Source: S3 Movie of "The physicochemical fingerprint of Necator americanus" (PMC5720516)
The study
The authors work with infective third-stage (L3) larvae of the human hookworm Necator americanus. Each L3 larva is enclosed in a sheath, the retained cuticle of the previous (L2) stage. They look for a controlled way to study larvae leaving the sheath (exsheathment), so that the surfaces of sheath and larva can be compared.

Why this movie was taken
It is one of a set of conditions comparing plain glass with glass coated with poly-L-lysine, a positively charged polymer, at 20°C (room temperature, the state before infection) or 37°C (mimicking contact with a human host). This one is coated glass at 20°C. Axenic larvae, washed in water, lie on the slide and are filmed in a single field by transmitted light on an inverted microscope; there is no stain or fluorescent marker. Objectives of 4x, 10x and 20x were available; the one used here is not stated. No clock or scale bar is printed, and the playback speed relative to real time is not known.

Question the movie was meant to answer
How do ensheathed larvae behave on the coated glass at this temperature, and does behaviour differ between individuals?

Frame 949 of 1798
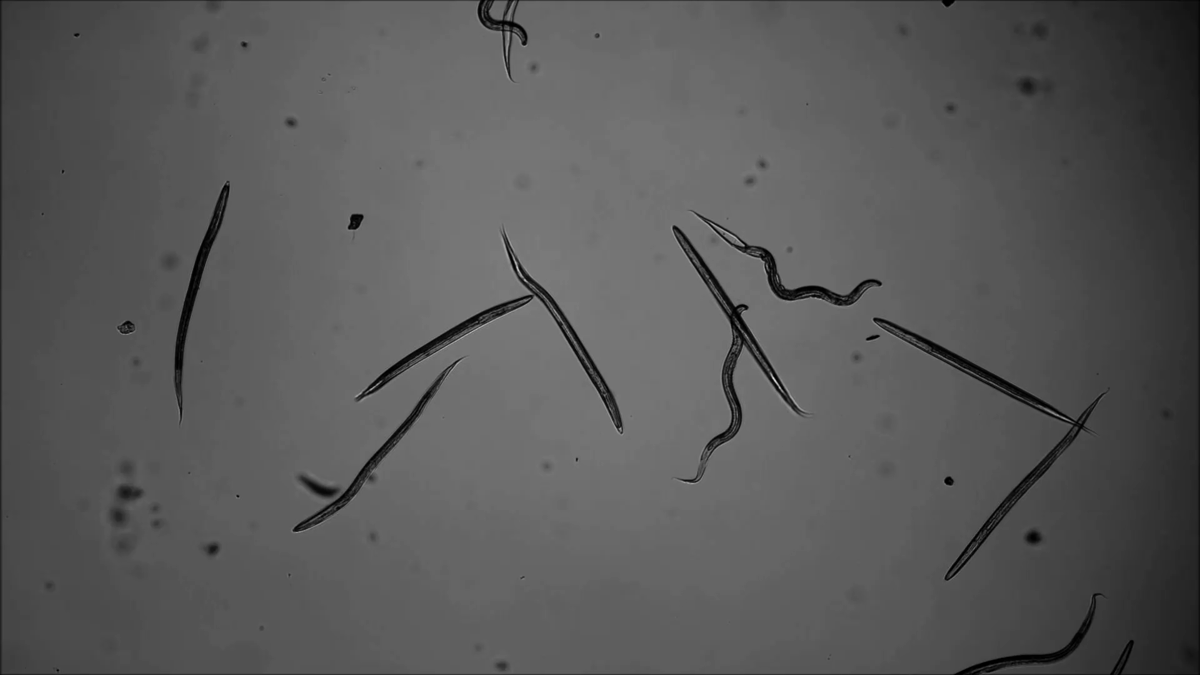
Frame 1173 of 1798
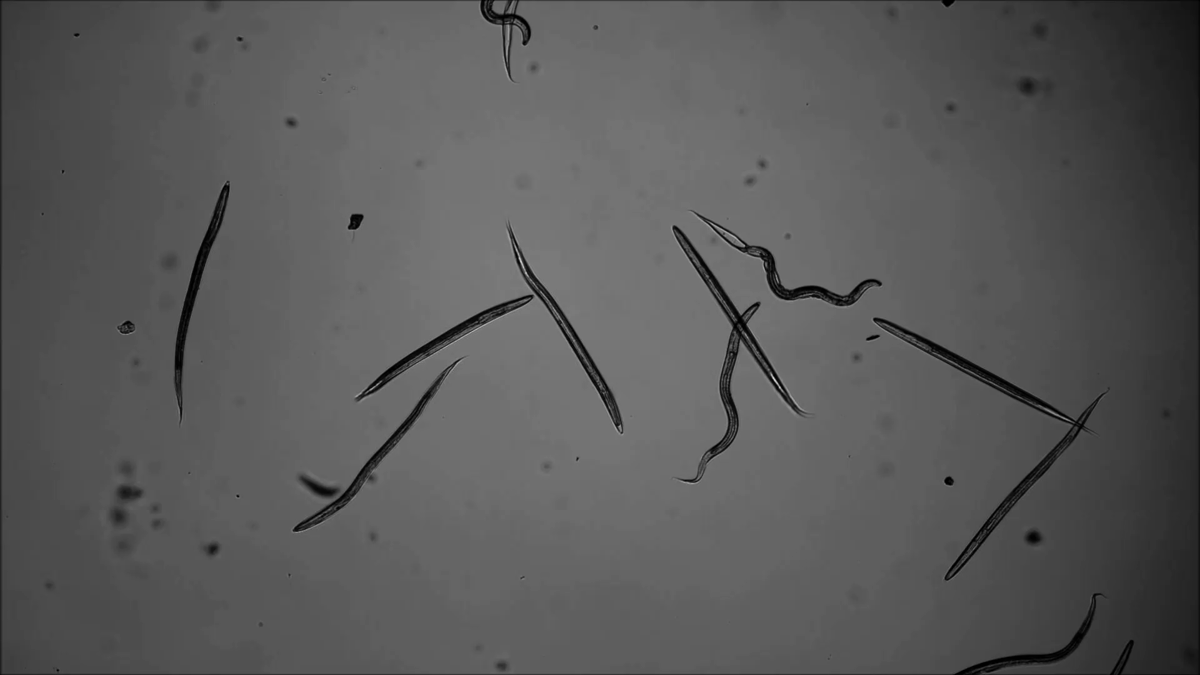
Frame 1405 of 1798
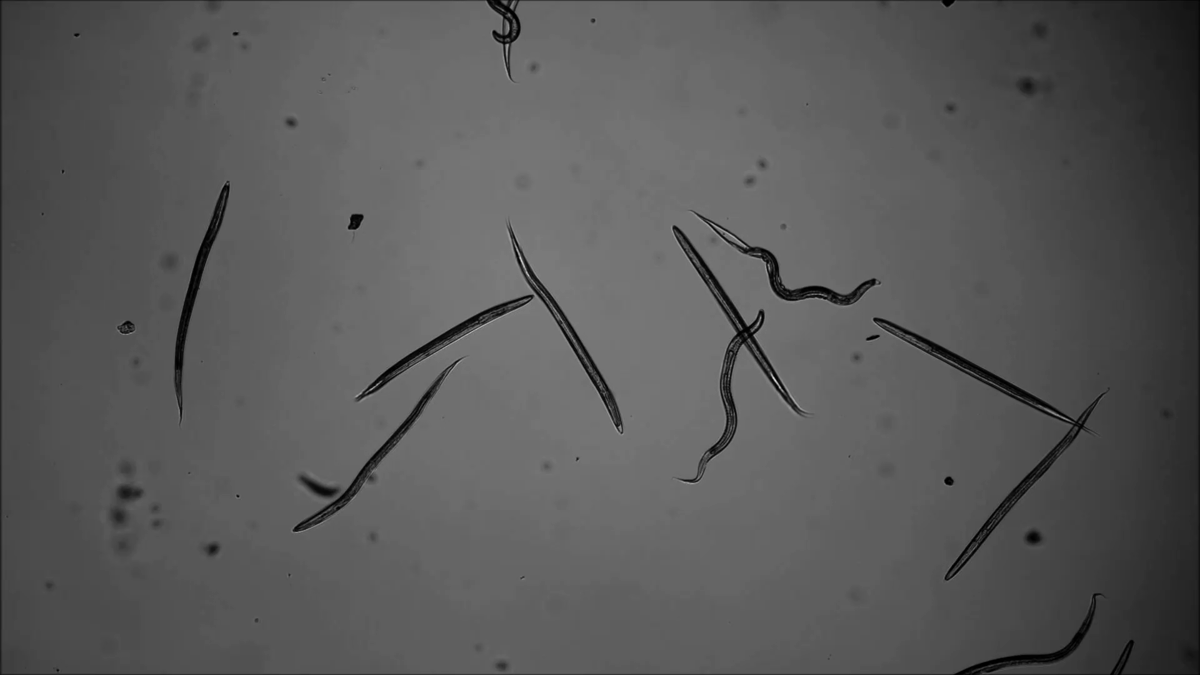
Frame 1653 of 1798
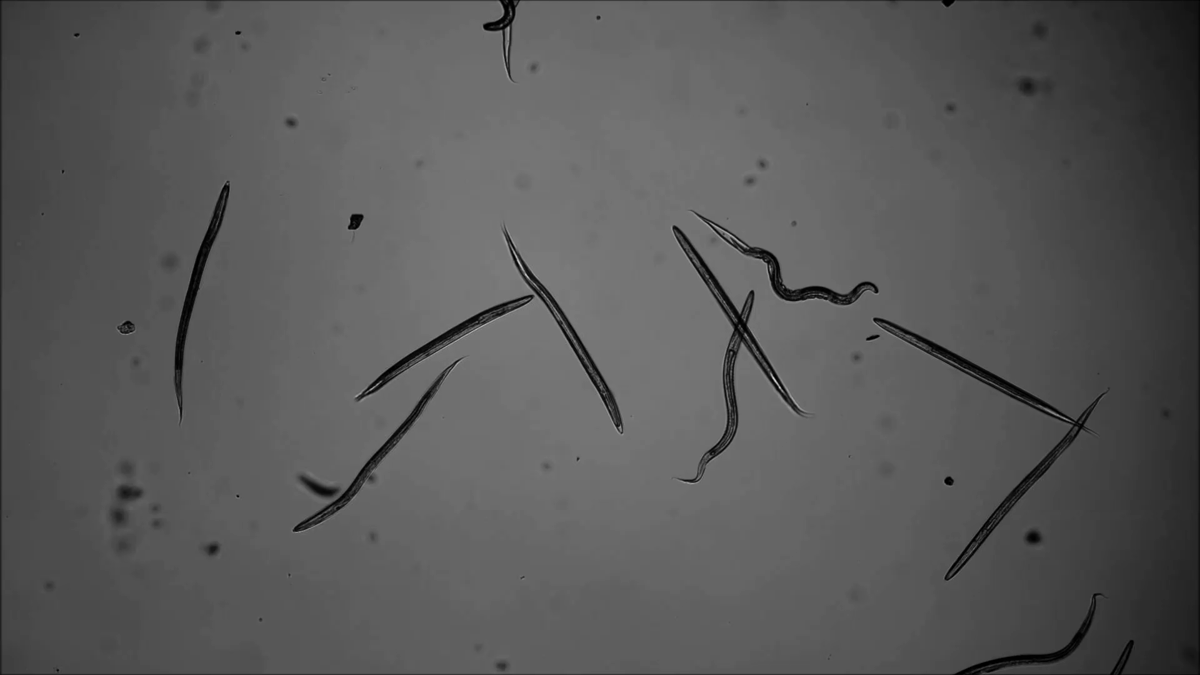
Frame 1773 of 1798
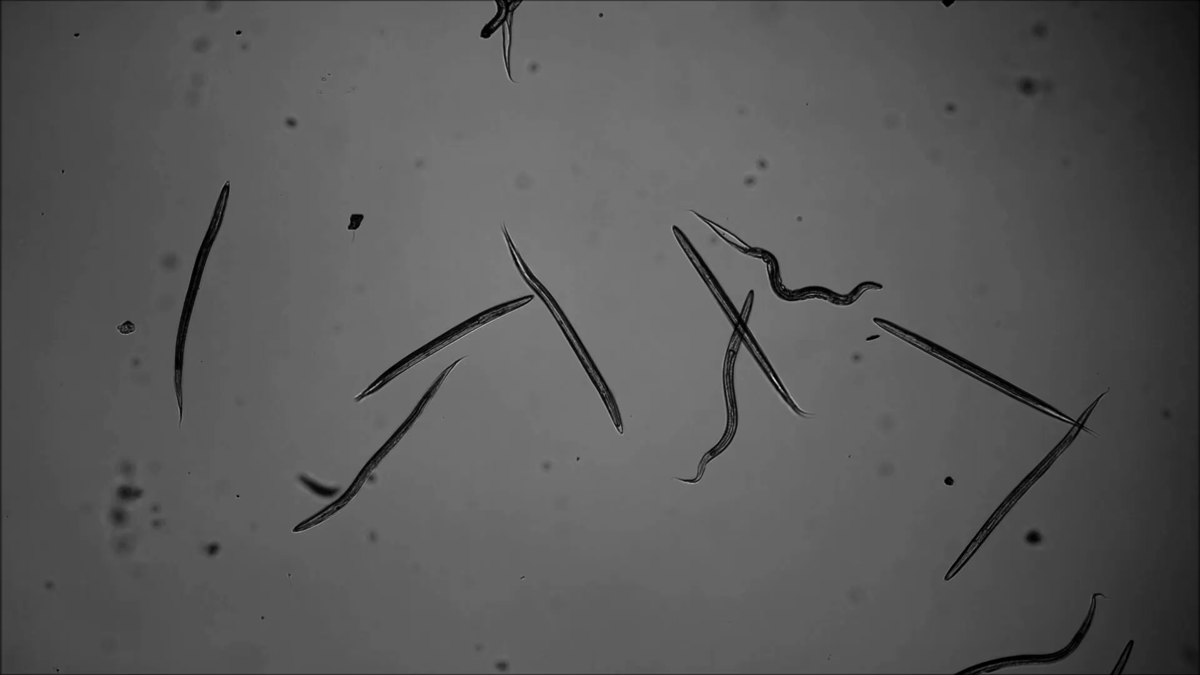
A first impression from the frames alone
A larva slides backwards and then forwards inside a sheath that stays still, at 20°C and without exsheathing. A clear cap opens at the head, then a slender pointed tail enters the formerly empty tail sleeve. Later the cap closes and the tail withdraws, while the sheath outline and mid-body bends stay put. The larva is therefore mechanically uncoupled from its sheath before any visible rupture and without host warmth. Repeated shuttling could loosen the sheath or test its ends, but that function is a guess. The surface may simply hold the sheath while ordinary locomotor effort moves the larva.

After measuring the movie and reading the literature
Hookworm larva slips inside its glued-down sheath
At room temperature, one hookworm larva of nine whose head and tail are both in view draws its head back from the sheath tip, pushes its tail into the empty end and then reverses, a closer look at the movement inside a static sheath that the authors already reported for this movie.

Infective hookworm larvae live inside the cast cuticle of the previous stage, a bag longer than the worm. The first reader saw one bent larva slide backward and then forward inside a still sheath at 20°C. What cannot be tested comes first: there is no depth, scale or clock, and no larva's later exsheathment is linked to its slip.

In this one larva the slip is real. The picture does not drift and the tail sleeve moves 0.15 px or less. Between frames 1270 and 1408 the clear cap at the head widens from 1.1 to 5.1 px, three of five internal windows move tailward by 3-4.5 px (the other two did not track), and the pointed tail enters the sleeve, empty since about frame 1060. The cap is closed by about 1630 and the tail pulls back after about 1660.

Several measurements go against a simple shuttle. The tail was in the sleeve at frame 1 and took about 1060 frames to leave, without a head-gap change. The tail travels about 20 px, the head and mid-body about 4. Part of the visible tail change is a sideways swing. The cap is mostly closed at 1480 while the tail stays in until 1660. The landmarks return only partly. The head end of the sheath swings. One cycle was seen.

The full two-ended cycle occurs in 1 of 9 larvae lying wholly in the field. A head-gap change of some kind occurs in 3 of 9; six show none at the frames sampled. One freely moving larva on uncoated glass at 20°C also changes its cap, and one at 37°C on coated glass retracts far before leaving; both were judged by eye. No change was noticed in S1, and S5 was not scored.

The most economical explanation, inferred rather than tested, is ordinary bending and extension inside a loose sheath pinned by charged glass (about 85%).

The authors already say the core of this. Citing this movie, they write that at 20°C the anchored larva can move only within the static sheath. Fig 1 gives thrashing as the step that makes room before puncture at 37°C, and Figure S1 gives only exsheathment percentages. They do not describe cap opening or tail entry, nor measure slip; that detail is all that is left as new. Searches found no dedicated paper, which is weak evidence. Verdict: real, small, seen in one larva, and in essence already in the source paper.

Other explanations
(a) Tilt or rotation without axial slip (about 5%): the decisive test (z-stack) cannot be run; three coherent windows and a tail newly lying in a static sleeve argue against it. (b) Active preparatory behaviour that loosens or probes the sheath (about 7%): one S4 larva shows a larger retraction before exit and the paper proposes thrashing makes room; against, the one S2 larva with a changing cap is on uncoated glass, where the authors say larvae do not exsheath, only one cycle is seen, and outcome is untested. (c) Shortening and lengthening of the body rather than translation (contributes; not separable here): head and tail travel differ about five-fold and out of phase. (d) Drift, focus or compression artefact (<2%): excluded by static controls.

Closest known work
PMC5720516 (opened): nearest; same movie, same statement that the larva moves inside a static sheath at 20°C. Left as new: only the description and pixel measurement of head and tail ends in one larva. PMC10676818 (opened by keyword): review; hookworm iL3s are encased in a sheath and N. americanus leaves it while penetrating skin; the returned passages say nothing on slip inside it. PMC10679320 (opened by keyword): Haemonchus exsheathment transcriptomics; returned passages concern methods. PMC12350745 (not opened, abstract opening only): Strongyloides pushing, puncturing and crawling on skin. Searches 28-30 and 36 returned no paper on axial sliding of an ensheathed strongylid L3; open titles and abstracts only, older parasitology poorly covered.

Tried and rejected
First head-gap metric: counted the dark sheath tip as larva; replaced in a check. Tail detection fails when the tail lies on the sleeve wall (gaps), so the sheets in a check decide those frames. Landmark windows s=95 and 105: unstable before frame 1300. Automatic S2 head gap: too noisy to quote, including one failure where two larvae touch. Six of the seven zoom crops of other heads in a check missed the heads; checks replace them. The idea that the coating is needed for head slip: rejected by one S2 larva.

